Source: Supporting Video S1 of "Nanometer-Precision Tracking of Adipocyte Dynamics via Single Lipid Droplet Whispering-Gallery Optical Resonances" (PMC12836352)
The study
The authors isolate mature adipocytes from visceral fat of FVB/N female mice, hold the floating cells under a porous transwell ceiling on an inverted microscope, and test whether each cell's large lipid droplet can be used as a natural optical resonator to measure its size and follow its changes.

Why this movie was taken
It is part of the basic description of the optical method. Lipid droplets are loaded with Pyrromethene 597, a lipophilic BODIPY laser dye, and a 532 nm pump laser is focused at the perimeter of a droplet. The movie is a single greyscale camera view, with no spectrum panel in the frames seen; brightness probably reports dye fluorescence and laser-induced light in the droplet channel. No lipolytic drug is mentioned for this movie. Not stated: pulsed or continuous-wave laser, frame interval, scale (typical droplets are about 60 µm).

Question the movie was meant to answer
When one point on the edge of a dye-loaded droplet is pumped, where does light appear in and around the droplet, and does the pattern change over time?

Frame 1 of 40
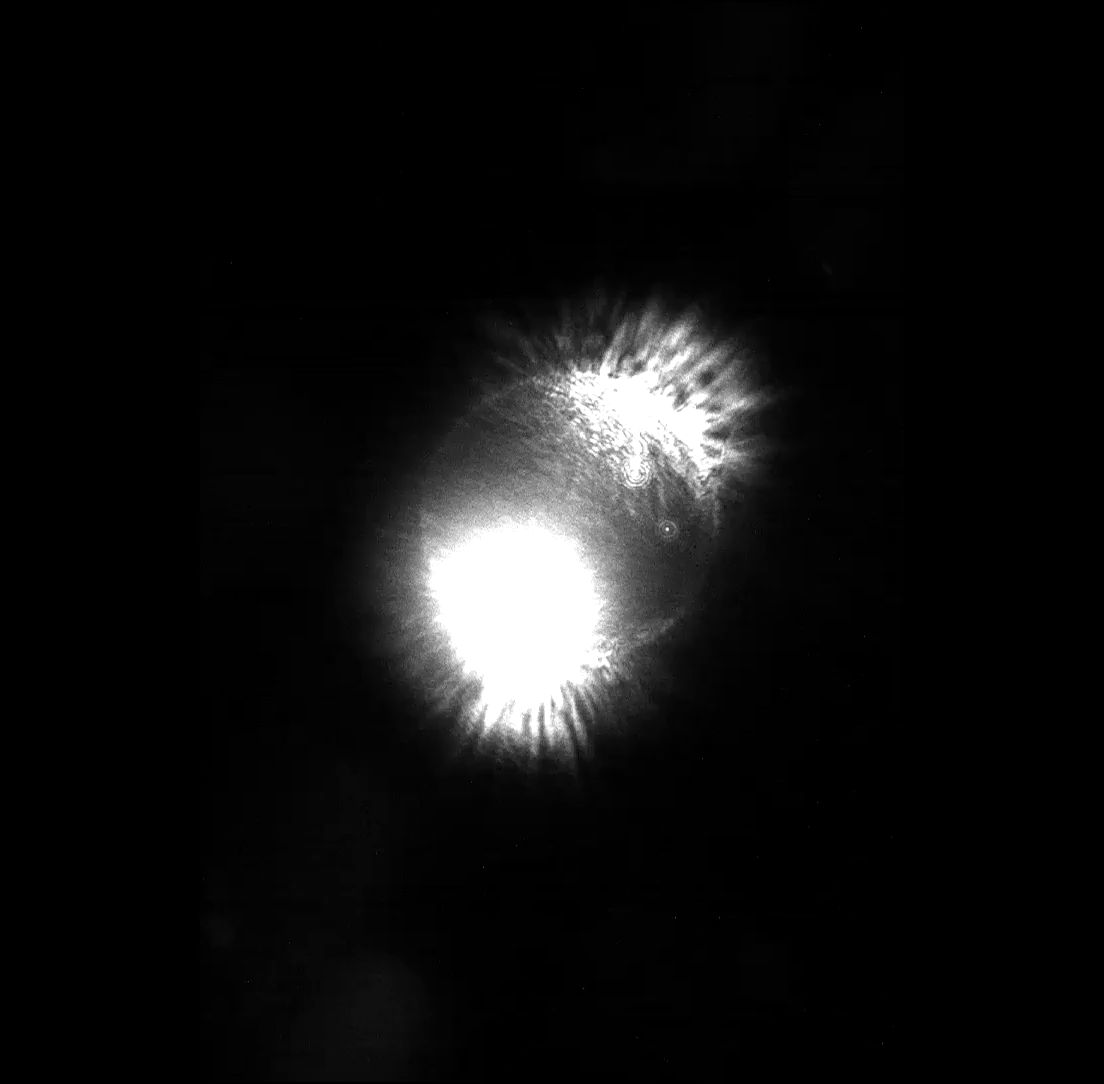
A mature white adipocyte is essentially one huge lipid droplet: a triglyceride core under a phospholipid monolayer coated with proteins such as perilipin-1, with the cytoplasm and nucleus squeezed into a thin shell beneath the plasma membrane. The cell stores energy by adding triglyceride to this core and releases it when lipases at the surface free fatty acids, so droplet size follows the fat balance. Surface tension keeps the droplet nearly spherical, and triglyceride has a higher refractive index than the surrounding cytoplasm, so light striking the boundary at a shallow angle can be trapped and circulate. Pyrromethene 597 dissolves in the core and supplies that light when pumped, which lets the experiment ask whether a living fat store can act as its own resonator.

Here the droplet is already being excited. Its faint, smoothly rounded outline suggests an intact, unilocular store, while a saturated region near one edge probably marks the pumped lipid. A second bright patch sits on the roughly opposite rim, where light leaves the droplet in outward streaks, perhaps scattered by the cytoplasmic shell. The rim between them stays dim, so circulating modes are possible, but pump light or fluorescence crossing and refracting through the lipid could also produce this pattern.

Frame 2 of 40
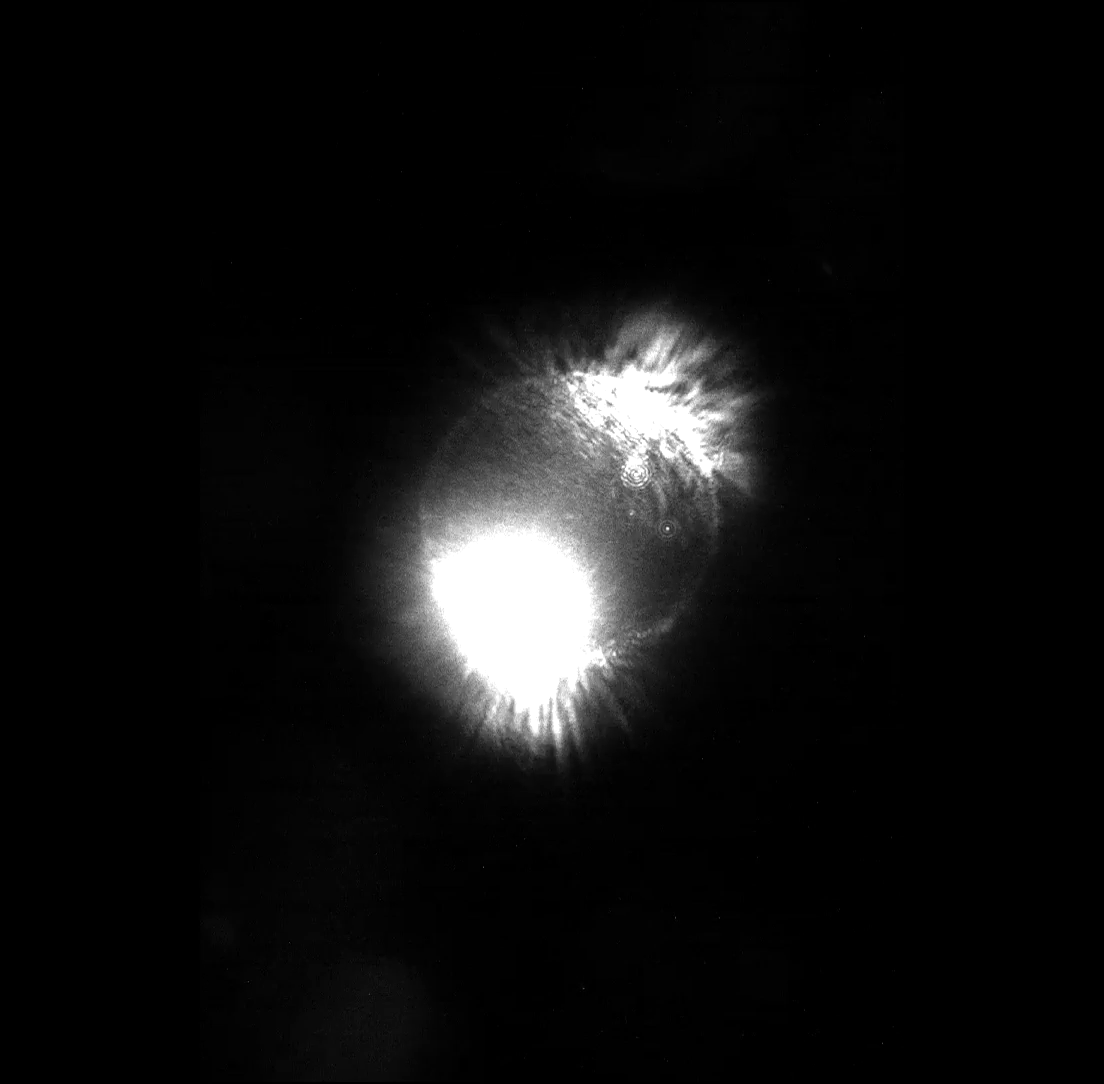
The droplet keeps its size and round outline, so the triglyceride store shows no visible shrinkage or deformation, but the light leaving it dims by about a tenth and is redistributed. The pumped lipid and the far rim weaken by similar fractions, which fits slightly weaker excitation. On the rim opposite the pump, the outward streaks also form a new pattern, which dimming alone would not do. Neither exit shifts along the rim, so nothing shows the cell rolling. More probably, very small changes in optical path, from organelle motion in the uneven cytoplasmic shell, a slight movement of the floating cell or the pump, or local heating of the lipid, redraw an interference pattern.

A thin arc of the droplet boundary beside the far patch is now easier to see. Light guided along the lipid–cytoplasm interface could leak out there, but so could ordinary scattered fluorescence, and without a spectrum this does not establish resonance.

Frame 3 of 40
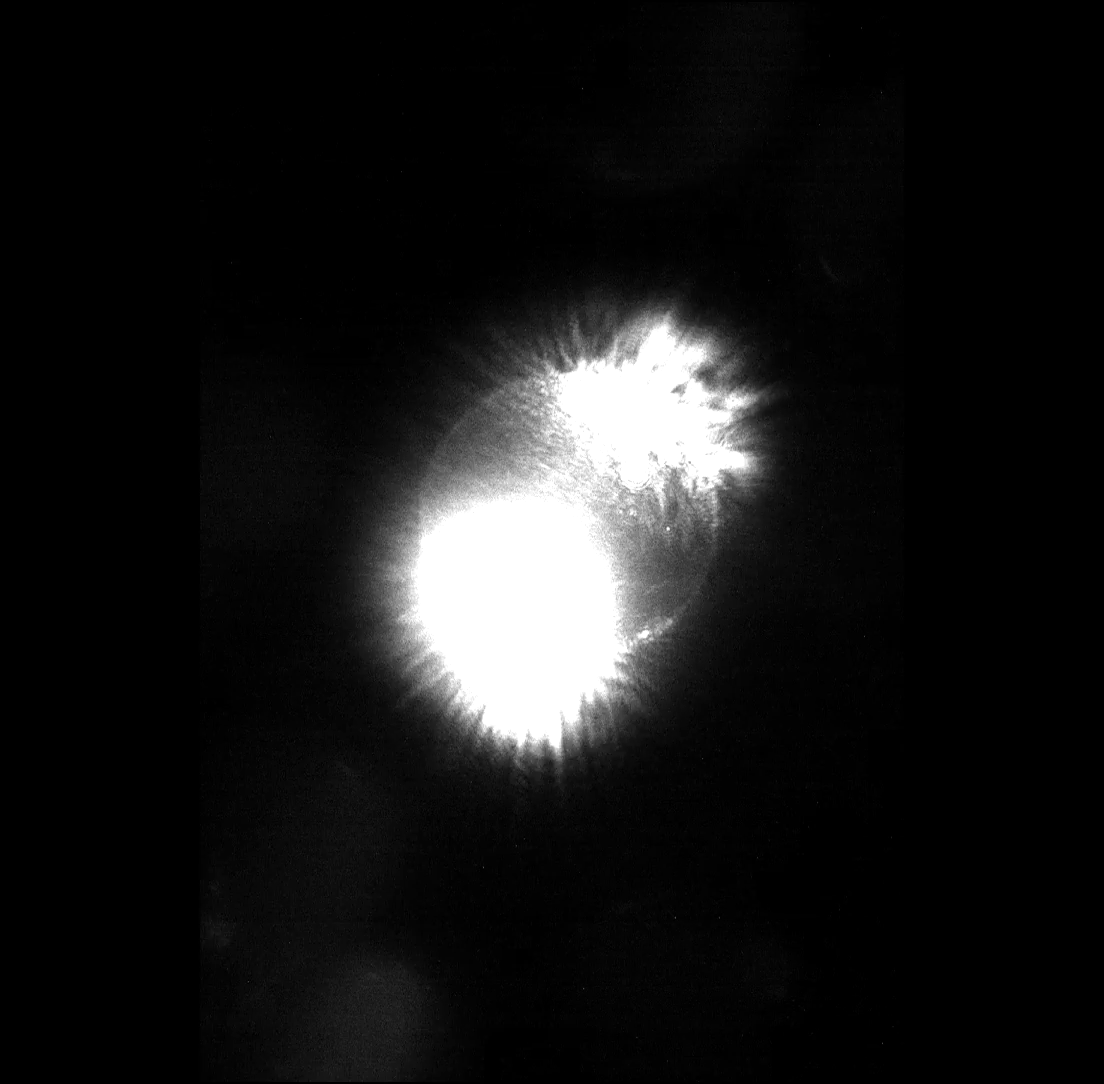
The droplet and everything around it become about twice as bright in one frame, while the fat store keeps its size and outline. The pumped lipid, the far rim, the glow through the core and the out-of-focus neighbouring material all roughly double. The joint brightening of the two exits therefore says nothing about whether light from the pump feeds the far rim, because unrelated material brightens by the same factor. The streaks outside both exits also lose between a fifth and a third of their contrast. A longer exposure would do both, adding light while blurring a pattern that keeps changing; stronger pumping should brighten the pattern without smoothing it, and a change of camera gain would not smooth it either. The camera probably gathered light for about twice as long, so this is unlikely to be a response of the cell.

With more light, more of the thin lipid–cytoplasm boundary is outlined. One short stretch of the shell near the pump brightens more than the field as a whole, probably at an irregularity in the cytoplasm. The rim still lacks a continuous bright ring.

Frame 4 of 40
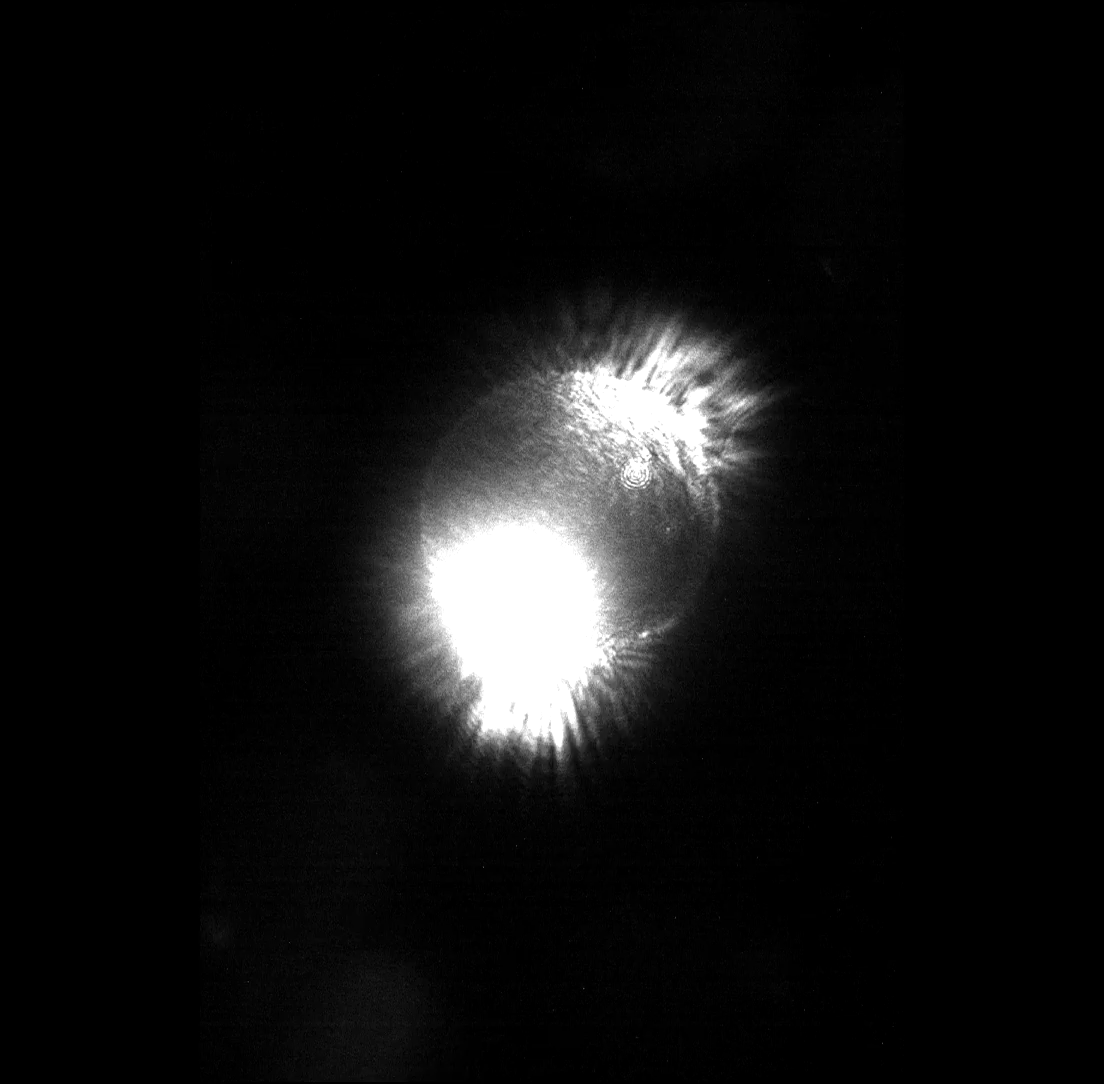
The droplet and its surroundings return to about half the light of the previous frame, near the level before the brightening, while the outline stays the same size. Triglyceride loss and dye bleaching are therefore not needed to explain the drop. The out-of-focus glow of neighbouring material halves as well, and the streaks regain their contrast, which fits a return to the usual exposure better than a change in this droplet. The scattering stretch of cytoplasmic shell near the pump keeps its place on the rim, which argues against the cell having rolled over this interval.

With less saturation, the far exit resolves into a grainy band just inside the lipid boundary, with streaks fanning outward. Such graininess probably reflects interference of fairly coherent light, either scattered pump light or narrow-band emission, added to ordinary fluorescence. The concentric rings beside it were already faintly present and are probably diffraction from a small particle or inclusion, not droplet modes. The rim still shows no continuous bright ring.

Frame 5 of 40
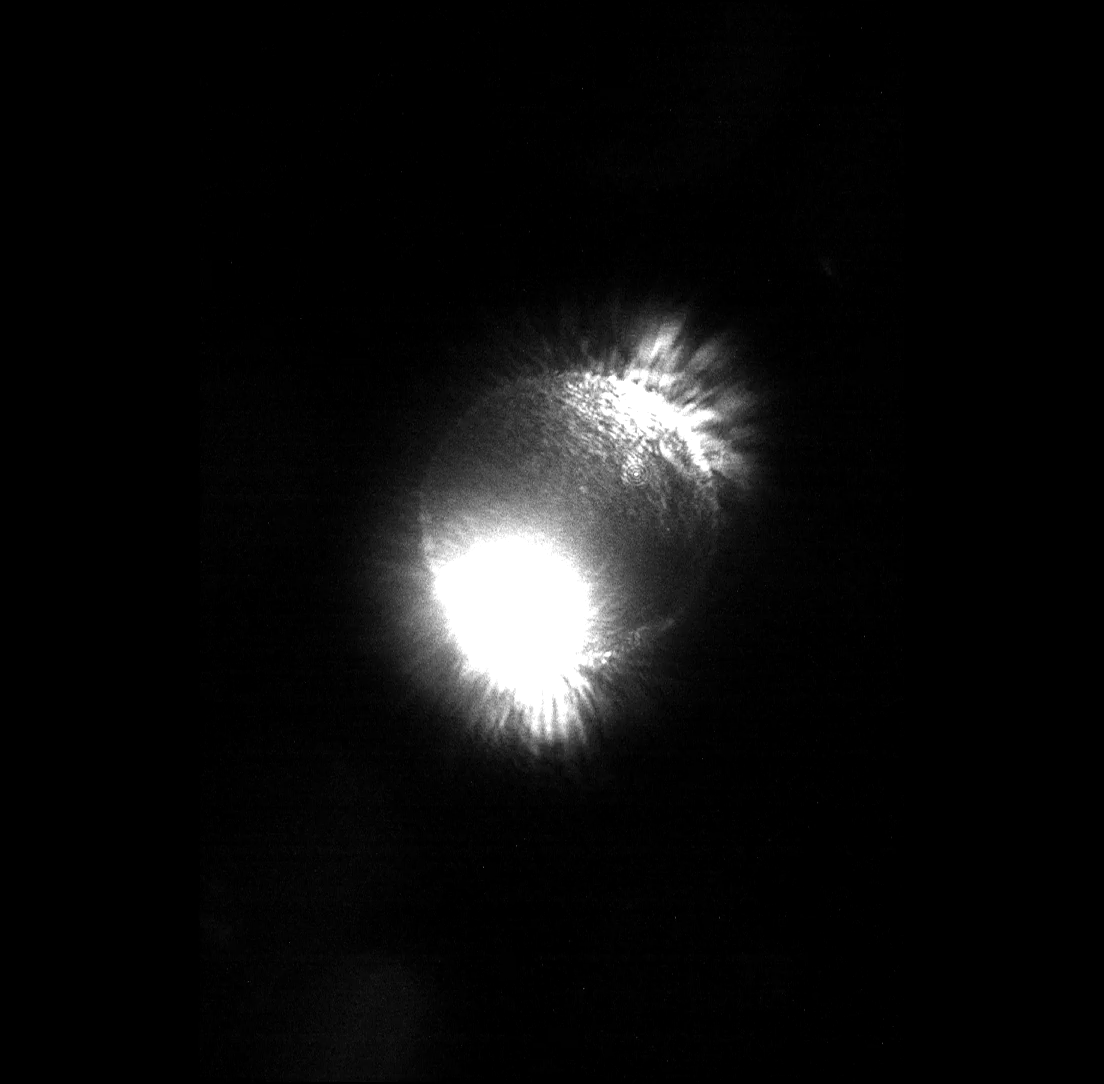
The droplet again holds its size and round outline, so its triglyceride store is not visibly changing, but it sends out less light, in a rearranged pattern. The pumped lipid, the glow through the core and the out-of-focus neighbours all fall by about a fifth, so weaker excitation is likely. The far rim loses more, and the streaks on both sides are redrawn, which dimming alone would not do. The brightest scattering in the cytoplasmic shell also appears closer to the pump. The light field falling on the shell has probably changed through small changes in optical path or pump delivery; nothing moves together around the rim as it would if the cell had turned.

With less saturation, the far exit shows graininess extending farther inward from the rim, supporting a contribution from coherent light that could be either scattered pump or narrow-band emission. The concentric rings keep their place while the surrounding pattern changes. Because the cell is also still, this cannot tell debris in the sample or optics from an inclusion in the shell. No continuous bright ring appears, leaving circulating modes unproven.

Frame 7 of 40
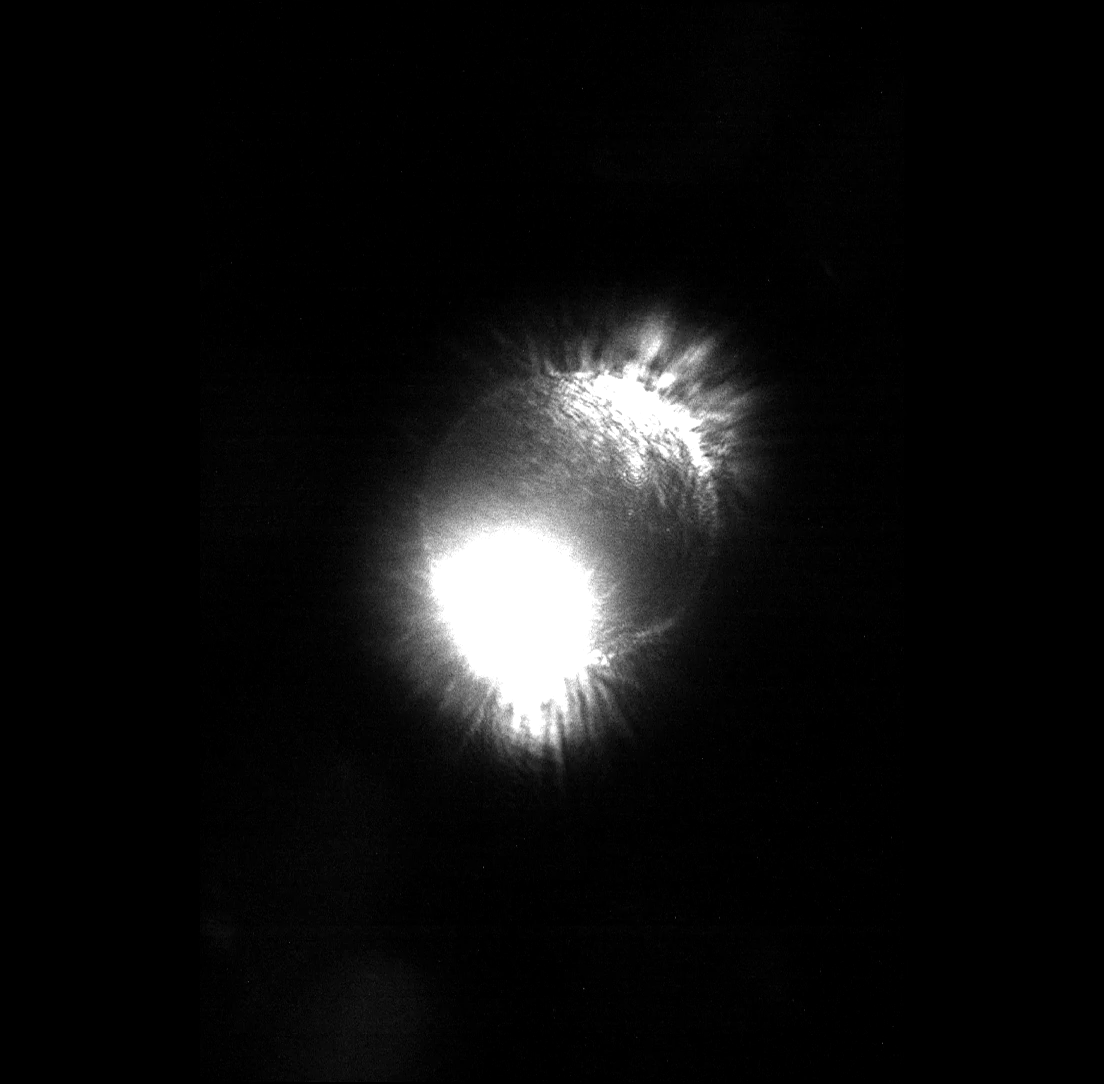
The adipocyte keeps its fat store intact, with the droplet at the same size and roundness, while the pumped lipid and far rim regain some of the light lost earlier. This recovery argues against lasting dye bleaching as the cause of the dimming and fits fluctuating excitation or pump alignment.

The far exit refills with saturated light. Its grains rearrange along with the outward streaks, while the scattering patch of shell beside the pump stays nearly in place. Interference patterns can change with subwavelength shifts in optical path, so organelle motion in the thin cytoplasm, slight lipid heating or a small pump shift could be enough, without the cell turning. Through the middle of the droplet, the grains are drawn out across the line from pump to far exit and do not follow the curve of the boundary. That fits light crossing the core better than light confined to the rim; close to the exit the two directions coincide and cannot be separated. Much of the rim remains dim, so resonance is still unproven.

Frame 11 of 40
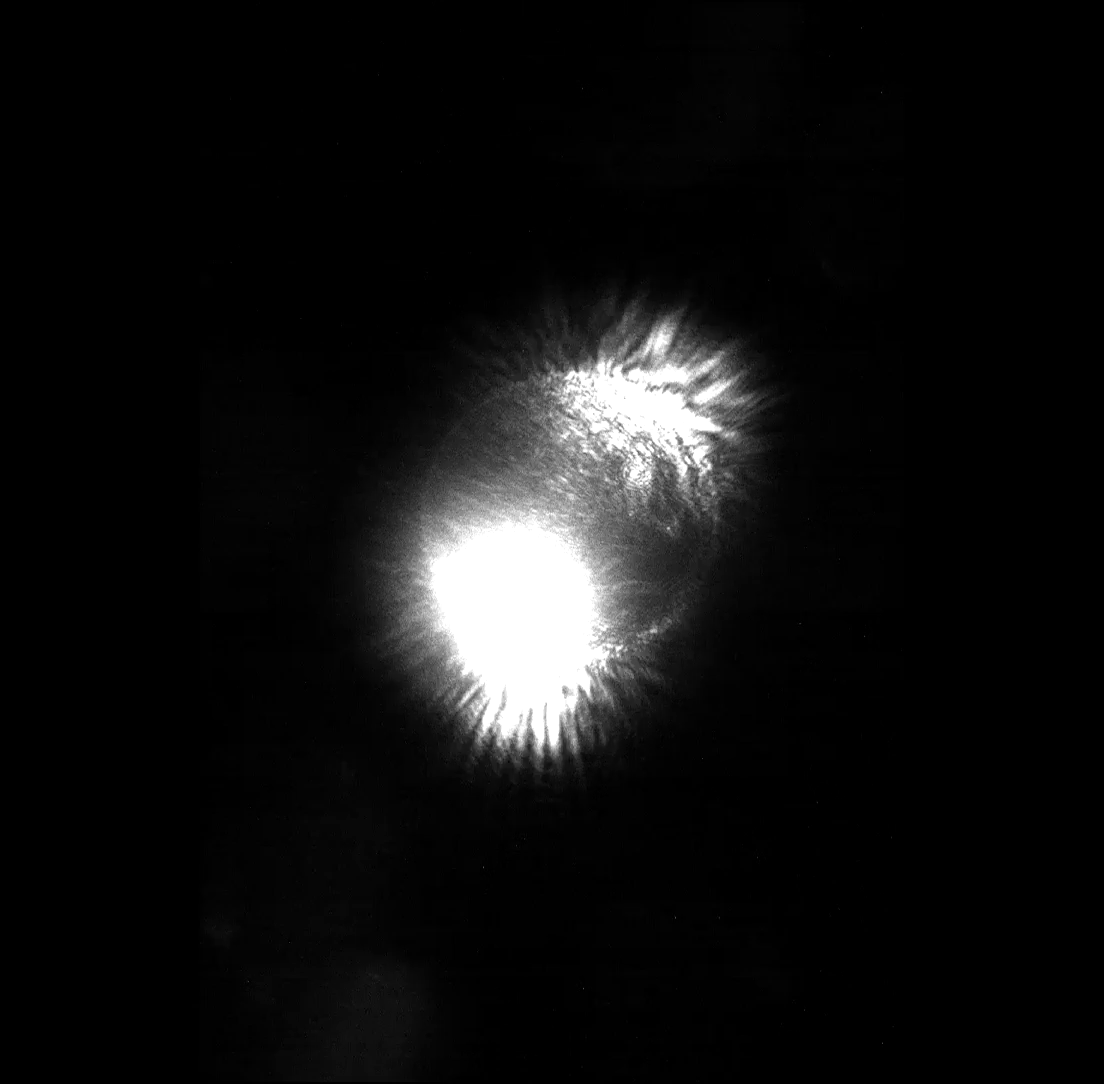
The triglyceride droplet keeps its size and smooth outline, so the fat store stays stable while light leaves it in a fine pattern that is redrawn in every frame. The two exits, the pumped lipid and the opposite rim, stay where they were, as expected if droplet geometry and pump position set the main route. The grains and streaks probably depend on much smaller optical-path changes, from organelle motion in the cytoplasmic shell, lipid warming or pump fluctuation; the movie cannot separate these.

The streaks outside both exits look crisp here, but some stored frames, this one included, carry less noise than the rest, so their clearer streaks and grains are not good evidence for a larger share of coherent light. The grains inside the far exit still lie mainly across the line from pump to far rim, so the route of light through the lipid has not visibly changed. The ringed specks hold their places and only vary in brightness, which neither dust nor an inclusion in a still cell would contradict. The rest of the rim remains faint, so circulating modes are still unproven.

